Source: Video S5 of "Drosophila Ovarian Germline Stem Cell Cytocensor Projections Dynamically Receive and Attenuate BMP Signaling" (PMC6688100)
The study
In the fly ovary, germline stem cells (GSCs) sit at the anterior tip of the germarium and contact somatic niche cells called cap cells, which secrete the BMP ligand Dpp. The authors study the GSC cytoskeleton and the thin cellular projections that GSCs make, and ask what these have to do with Dpp signaling.

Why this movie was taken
It is part of the basic description of actin-based projections in living GSCs, here around the time of a GSC division. Ovarioles from 3-5 day old adult females were cultured ex vivo at room temperature and imaged by confocal microscopy. The F-actin marker UASp-LifeAct.GFP is expressed in the germline only; it is shown in greyscale, brighter meaning more F-actin. No drug or knockdown is mentioned. Single panel, maximum projection over 1.5 µm. The clock is min:s, from 00:00 to 47:42, about 54 s per frame. Scale bar 5 µm. Cells and niche are not labelled in the frames.

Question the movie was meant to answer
How do the shape, cortical F-actin and projections of a GSC behave over time as it goes through division?

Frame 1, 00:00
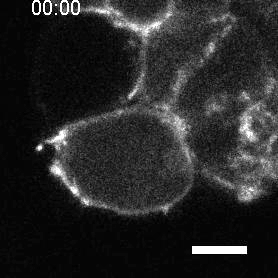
The germline stem cell (GSC) sits at the tip of the germarium, held against somatic cap cells that secrete Dpp. BMP signaling there keeps it a stem cell, and its division normally leaves one daughter on the niche while the other moves away and differentiates as a cystoblast. LifeAct is expressed only in the germline, so cap cells are invisible and any actin protrusion entering their territory must come from a germ cell. The movie asks whether the GSC keeps its cortical polarity and projections while it remodels its cortex to divide.

The large central cell, about 12 by 9 µm, is probably the GSC, and its narrower end probably faces the niche. It is still a single cell with no furrow. Its F-actin cortex is continuous but uneven, densest in two patches at the edges of the narrow end, with a weaker stretch between them. From one patch a projection about 2 µm long with a bright tip reaches into unlabelled space. This suggests actin assembly is concentrated at the niche side. A second thickening lies on the opposite side, where abutting germ-cell cortices may add together. The diffuse LifeAct signal inside the cell is low apart from a slightly brighter area against that far cortex, whose identity is unclear, and it does not reveal the cell-cycle stage. Neighbouring germ cells share cortical boundaries with the GSC, and the actin-rich clusters beyond are probably more differentiated germ cells. The dark rounded cell beside it has a very faint outline of its own, so it is more likely a weakly expressing germ cell than soma.

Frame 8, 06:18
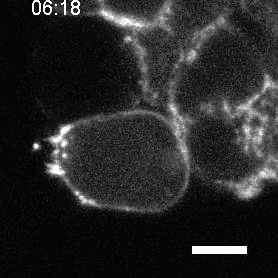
The GSC keeps its F-actin polarised toward the presumed niche while actin structures come and go there. The two dense patches persist at the edges of the narrow end. In the stretch between them, bright actin appears at 02:42 and 03:36, is nearly absent at 04:30, and returns as several puncta by 05:24 and 06:18. A turnover of a minute or two would suit small dynamic assemblies at the contact face, such as short protrusions seen end-on or endocytic patches; LifeAct cannot tell these apart, and slight movement through the thin slab could also make them flicker.

The projection's bright tip persists about 2 µm out and hardly shifts, so this protrusion is stable over minutes. Its shaft is now too faint to follow, probably because it thinned or left the thin optical slab rather than severed; a short stub still points from the nearest patch toward the tip.

Elsewhere the cortex changes little. The GSC has not rounded and shows no furrow, so nothing here yet marks entry into mitosis. Actin in the neighbouring germ cells fluctuates without a clear trend.

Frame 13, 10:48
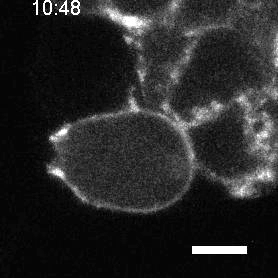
The GSC is taking down the fine actin structures at its presumed niche face while keeping the rim of that face. The projection's tip is still bright at 07:12, only a faint trace at 08:06 and gone by 09:00. The puncta between the patches dim over the same minutes and are lost by 09:54, leaving a weakly labelled face between two dense patches. Actin disassembly or retraction would fit, but the projection and puncta may also have left the thin slab. The persisting patches argue against wholesale loss of focus, though not a small tilt; they are probably the edges of an actin-rich collar around the niche contact.

The lateral thickening near the niche also fades, and the cortex becomes more even and the far side more smoothly convex. This could be early mitotic remodelling, but the cell remains elongated with no furrow. A short spike at the GSC's side grows by 10:48 where another germ cell meets it, so its owner is uncertain.

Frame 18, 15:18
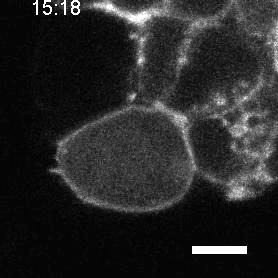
The GSC is now losing the actin-rich rim of its presumed niche face while a diffuse LifeAct pool builds up inside the cell. Both patches are strong until 11:42. The one on the side of the dark rounded cell dims at 12:36 and is largely gone by 13:30; the other declines more slowly, to a small focus at 13:30 and then a spike about 1 µm long pointing out of the cell at 14:24 and 15:18. The weakly labelled face between them now reads as a thin, continuous cortex, so the "collar" I proposed was not a lasting landmark.

Over the same minutes the diffuse signal in the middle of the GSC climbs by nearly 30%, more in the centre, where the nucleus should lie, than near the cortex. The dark neighbour's interior does not change, so this is not brighter imaging of the whole field. Actin released from niche-side structures could feed this pool. The central emphasis would also fit the nuclear envelope becoming leaky as mitosis begins, though no nuclear marker is present and a shifted slice could contribute. The cell is not measurably rounder and shows no furrow, so mitosis remains unproven.

The lateral spike becomes a punctum separate from the GSC cortex, beside the neighbour's border, making a neighbour's origin more likely.

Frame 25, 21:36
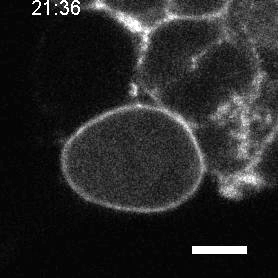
The GSC is now smoothing its whole outline and strengthening its F-actin cortex, which makes entry into mitosis more likely. The niche-side spike is still present at 16:12, shrinks to a nub by 17:06 and is essentially gone by 18:00. By 19:48 the angular, flattened niche face has become convex, and by 21:36 the corner against the neighbouring germ cell has smoothed too.

The diffuse LifeAct pool inside the cell peaks at about 17:06, nearly half above its starting level, and then falls most of the way back by 21:36. As it falls, from 19:48, the free cortex away from the neighbours becomes thinner and about a fifth brighter, ending as a sharp, almost continuous ring. Polymerisation of cytoplasmic actin onto the cortex would link the two changes. Loss of angles on both sides is hard to explain by a focus shift alone and fits rising cortical tension, probably driven by myosin, which is not labelled here.

The cell is still an oval about 9 µm wide with no furrow, so it has smoothed without rounding into a sphere. A very faint signal just outside the former niche-side corner could be a leftover protrusion or retraction fibre. Losing these actin structures need not mean detachment, since adhesion to cap cells is not visible.

Between the neighbouring germ cells, a border becomes incomplete at 21:36, probably by leaving the slab.

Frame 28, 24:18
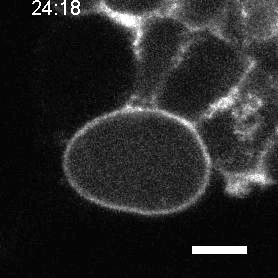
The GSC holds its smooth, tensed form under the strongest and most even F-actin cortex so far, with no new niche-side projection. The free cortex peaks at 22:30, roughly 40% brighter than at the start, while the diffuse pool inside the cell falls back to its starting level by 24:18. This fits a transfer of actin from cytoplasm to cortex that is now complete, and suggests that the cortex has settled into its presumed mitotic state. There is no equatorial actin band or furrow, so cytokinesis has not begun.

The cell remains an oval and lengthens only slightly, to nearly 13 by 9 µm. It has therefore smoothed without becoming a sphere, perhaps because neighbours and niche adhesion confine it, though neither force is visible. A small punctum lies just outside the former niche-side corner, clearest at 22:30 and fainter afterwards, within about 0.6 µm of where the dense patch on that side had been. A retraction fibre or protrusion remnant anchored at the old contact would sit there.

The neighbouring germ cells shift more. Their shared border is continuous again by 23:24, supporting the earlier view that it had left the slab. Beyond, diffuse actin resolves into a thick border and a separate convoluted cluster; movement of the tissue through the slab probably contributes. The gap beside the lateral punctum closes, so actin there now abuts the GSC cortex and its owner is again uncertain.

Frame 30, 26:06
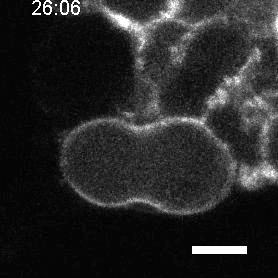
The GSC has left its mitotic hold and begun cytokinesis, which settles that it was dividing; the preceding pause was probably metaphase. By 25:12 it lengthens from about 13 to 14 µm and its flanks flatten, while the cortical F-actin dims at both poles. By 26:06 it is about 16 µm long, and a furrow on both flanks has narrowed its middle to about 6.5 µm.

Spindle elongation and polar relaxation would explain the stretching, with Rho-driven actomyosin closing the equator, though neither spindle nor myosin is labelled. The furrow actin is brighter than at the poles but does not form an intense band.

The furrow cuts across the presumed niche axis, as expected if one daughter stays on the niche. The niche-side pole barely moves while the opposite pole advances about 2 µm toward neighbouring germ cells, consistent with niche anchorage. The niche-side cortex looks ragged, but no distinct projection is resolved. Lateral actin stays outside as the furrow pulls inward, again favouring a neighbour's origin.

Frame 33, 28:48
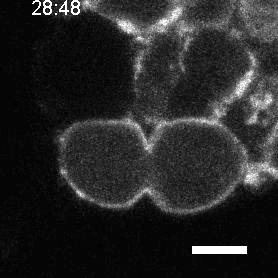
The GSC is closing its cytokinetic furrow, while the presumptive niche-side daughter begins to rebuild an angular, actin-rich niche face. The neck narrows from about 6.5 to 3.6 µm at roughly 1 µm per minute. The furrow sharpens from a shallow saddle to a cleft, brightens at its tips, where two cortices fold together, and cuts deeper on the flank facing germ-cell neighbours. An actomyosin ring is the likely driver; its uneven closure could reflect local contractility or attachment, or an oblique slice. Cytoplasm is still continuous through the neck.

The pair lengthens to about 17 µm, again mostly by advance of the outer pole. The two lobes are similar in size, so any fate asymmetry does not come with a marked size difference in this slice.

At the niche-side pole, a corner appears by 27:54, and by 28:48 the face has flattened with F-actin foci at both edges and a third on the adjoining flank. All three lie within about 1 µm of the mother's dense sites before mitosis, which suggests that those sites kept some positional mark, perhaps adhesion, through the smooth stage. Niche-directed actin polarity thus probably starts returning before cytokinesis ends, though no clear projection has regrown.

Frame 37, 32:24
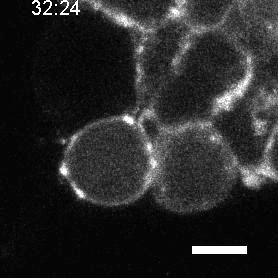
The GSC has completed furrow ingression and become two apposed daughters, and the niche-side one is re-polarising its actin ahead of its sister. The neck narrows sharply by 29:42, and by 30:36 paired cortices separate the daughters. Puncta on this interface at 31:30 and 32:24 could be remnants of the contractile ring or new contact actin. The movie cannot show abscission; in fly GSCs generally, a cytoplasmic bridge persists until mid-G2, long after furrowing [PMC4372032].

The niche-side daughter rounds to about 8 µm, so the flat face in my last note was transient. Its foci at the niche pole and adjoining flank stay in place and brighten, suggesting localised actin assembly, and another strengthens beside the neighbouring germ cell. As the daughter rounds away from the corner it held at 28:48, a small punctum is left just outside it from 29:42, clearest at 32:24. It lies at nearly the same place as the punctum outside the mother at 22:30 and close to her old corner patch. A retraction fibre or an anchored protrusion tip at that site is therefore more likely than a new projection.

The outer daughter's cortex becomes broad and dim, probably because it is tilting out of the slab, so its weaker actin is not good evidence of fate asymmetry.

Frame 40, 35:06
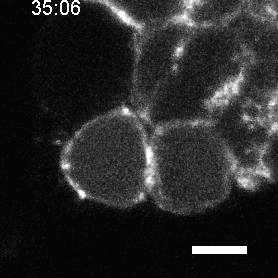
The two daughters are leaving their mitotic shape and flattening against each other, as expected when cortical tension falls after division. The niche-side daughter is still round at 33:18, but by 35:06 it is angular, with a flatter niche-facing flank and a corner at the neighbouring germ cell. The puncta between the sisters merge by 34:12 into a straighter, brighter F-actin band about 4 µm long. Two apposed cortices add signal there, but its patchy brightness may also include new contact actin or ring remnants.

The niche-side foci persist, although the one at the pole dims slightly. The small punctum outside the former niche corner shifts by up to about 0.8 µm between frames but ends where it lay at 30:36, so it is not advancing. A structure that stays put while the cell rounds favours an anchored remnant over a growing projection. A fainter punctum lies roughly 2.5 µm out, and no continuous shaft links either to the cell.

The outer daughter's cortex sharpens, supporting a focus effect earlier. It remains dimmer than its sister's, hinting at an actin asymmetry that one slice cannot establish.

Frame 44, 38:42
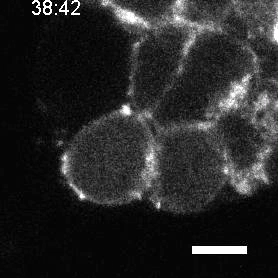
The niche-side daughter is consolidating F-actin at its presumed niche face. The single pole focus becomes paired puncta by 36:54, then a patch about 1.5 µm long, while the adjoining flank focus persists. The focus at the corner with the neighbouring germ cell strengthens from 37:48 and bulges slightly outward. These sites hold while the rest of the cortex stays thin, suggesting local actin assembly, perhaps around re-forming adhesions, which are unlabelled. The cell also stretches slightly between the niche pole and the sister, from nearly equal axes to about 1.2 times longer than wide, so post-mitotic spreading is slow but under way.

The small punctum remains just under 1 µm outside the cell without advancing, as an anchored remnant would. Faint signal farther out persists, but no shaft links it to the daughter.

The band between the sisters is bright until 36:54, then dims and broadens by 38:42. Dispersal of ring or contact actin would fit, but so would a tilting interface, since the outer daughter's cortex blurs too. That daughter has a focus beside the old furrow, intermittently visible from 36:00.

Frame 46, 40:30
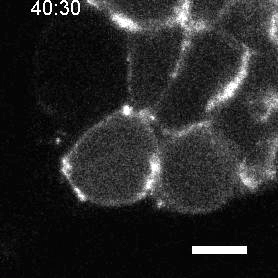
The niche-side daughter straightens one side while keeping its F-actin foci, so it is still changing slowly from its mitotic shape toward an interphase-like one. Its flank toward the dark rounded cell straightens by 40:30, and the pole patch now sits at a blunt corner, although overall the cell is no longer or narrower than before. The three niche-side foci hold their places, which suggests stable sites of actin assembly or adhesion.

The punctum outside barely moves, but its gap from the cell widens from just under 1 to about 1.5 µm as the flank flattens. The cell is thus drawing back from a fixed structure, as it would from an anchored protrusion tip or retraction remnant, though no shaft is visible.

The band between the sisters sharpens into a bright arc about 3-4 µm long on the side away from the germ-cell neighbours. Its quick return favours a tilting interface over my suggested actin dispersal.

The faint outline of the dark rounded cell, about 8 µm wide and traceable since the start, is clear here and supports a weakly expressing germ cell. The punctum lies between that cell and the daughter, so either could own it.

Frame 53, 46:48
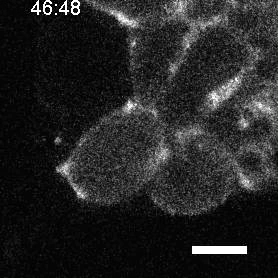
The niche-side daughter regains a tapered, polarised, interphase-like form, with F-actin foci at both corners of a flat stretch on the presumed niche side. Its shape changes slowly until 43:12 and faster after that: it lengthens from about 8.7 µm to 9.2 µm at 45:00 and nearly 10 µm at 46:48, its sides straighten, and the pole patch sharpens into a point projecting roughly 0.5 µm. The flat stretch, about 3 µm long, has the size of the mother's narrow end but does not lie on the same part of the contact. It runs from the pole focus to the flank focus, whereas the mother's narrow end ran from that pole site to the corner now marked only by the outside punctum. The daughter may thus have given up part of the mother's contact while keeping two of her sites, at least in this slice. Falling cortical tension plus anchorage at these sites would explain the taper, though adhesion is unlabelled.

The point could be an early protrusion, but no long projection has regrown. The punctum outside stays about 1.5 µm from the flank and still lacks a visible shaft, so it is persistent but of unproven origin.

The actin band between the sisters shortens from 43:12 and fades by 45:00. Borders near this interface blur too, so tilt or loss of focus is as likely as disassembly. Separation remains unproven.

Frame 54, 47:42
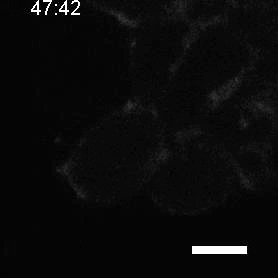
The two daughters show no resolvable change in this last interval. LifeAct signal drops in every germ cell at once while each cortex, focus and border keeps its place, so this is a change in imaging or display rather than actin disassembly, and F-actin levels cannot be compared with earlier frames.

The niche-side daughter still has its tapered form, with foci at both corners of the presumed niche face and at the junction with the neighbouring germ cell. The detached punctum also stays put, still without a visible shaft.

The movie therefore ends about 22 minutes after furrowing began, with niche-side actin polarity largely restored but no long projection like the mother's regrown. That supports a sequence in which the GSC loses its niche-side actin structures before division and starts rebuilding them during and after cytokinesis, although slice shifts may explain part of the loss. Niche contact, Dpp signaling, daughter fate and abscission are not visible here.

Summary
The GSC assembles actin-rich structures on its presumed niche side, dismantles them before dividing, and starts rebuilding them at nearly the same places in the niche-side daughter. At 00:00 F-actin is dense in two patches at its narrow end, which bears a projection about 2 µm long. The projection disappears between 07:12 and 09:00, then the patches fade from 12:36. A short spike remains until about 17:06. Meanwhile diffuse LifeAct inside the cell rises by nearly half, peaking at about 17:06, and falls back by 24:18 while the cortex brightens. By 21:36 the GSC is a smooth oval with an even cortex, probably under mitotic tension, and it holds that form until about 24:18. It elongates at 25:12, furrows by 26:06, and has paired cortices between the daughters by 30:36. Its niche-side pole barely moves while the opposite pole advances, consistent with anchorage to cap cells. F-actin foci return to the niche side from 27:54 and persist. The niche-side daughter elongates slowly and is tapered by 45:00-46:48, with a point about 0.5 µm long but no long projection. The 47:42 dimming affects the whole field and is an imaging change.

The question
The movie answers this partly. It shows shape and cortex clearly: an angular, polarised cell (00:00) becomes a smooth oval with a bright, even cortex (19:48 to 24:18), without rounding into a sphere, then furrows (26:06 to 28:48) and yields two daughters, the niche-side one tapering again (45:00). Projections are less certain. The long one is lost about 17 minutes before furrowing is visible, a short spike lingers, and no comparable projection regrows within about 22 minutes of furrowing. A small punctum at the mother's old niche-side corner may be a remnant that lasts through division. Because the slab is only 1.5 µm thick, projections may have left it. This is one cell, with no marker for mitotic stage, cap cells or Dpp signaling, so signaling consequences and daughter fate remain unanswered.

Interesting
1. The daughter's niche-side foci reappear within about 1 µm of the mother's dense sites, starting before the furrow closes (28:48). Niche adhesions could preserve a positional cue through mitosis. Fairly sure of the position, unsure of the cause. Test: image E-cadherin, a cap-cell marker and LifeAct in full volumes, then reduce E-cadherin in the GSC.

2. Niche-side structures disappear in steps (projection, puncta, patches, spike) over about 10 minutes, as a diffuse pool rises inside the cell, which then falls as the cortex strengthens. Actin may move from niche structures through the cytoplasm to the mitotic cortex; nuclear envelope breakdown may add to the central rise. Sure of the rise and fall, since the dark neighbour stays constant; low to moderate confidence in the cause. Test: volume imaging with histone and nuclear-envelope markers, photoconvertible actin, and a live Dpp-activity reporter.

3. A LifeAct punctum stays outside the niche-side daughter from 29:42 to the end, without a visible shaft or net movement. One was seen at nearly the same place at 22:30, by the mother's old corner patch. It could be an anchored retraction-fibre remnant, a protrusion tip or a shed fragment, or belong to the dark neighbour. Moderate confidence that it marks the old contact, low for its identity. Test: a germline membrane marker expressed in single GSC clones, imaged at higher resolution.

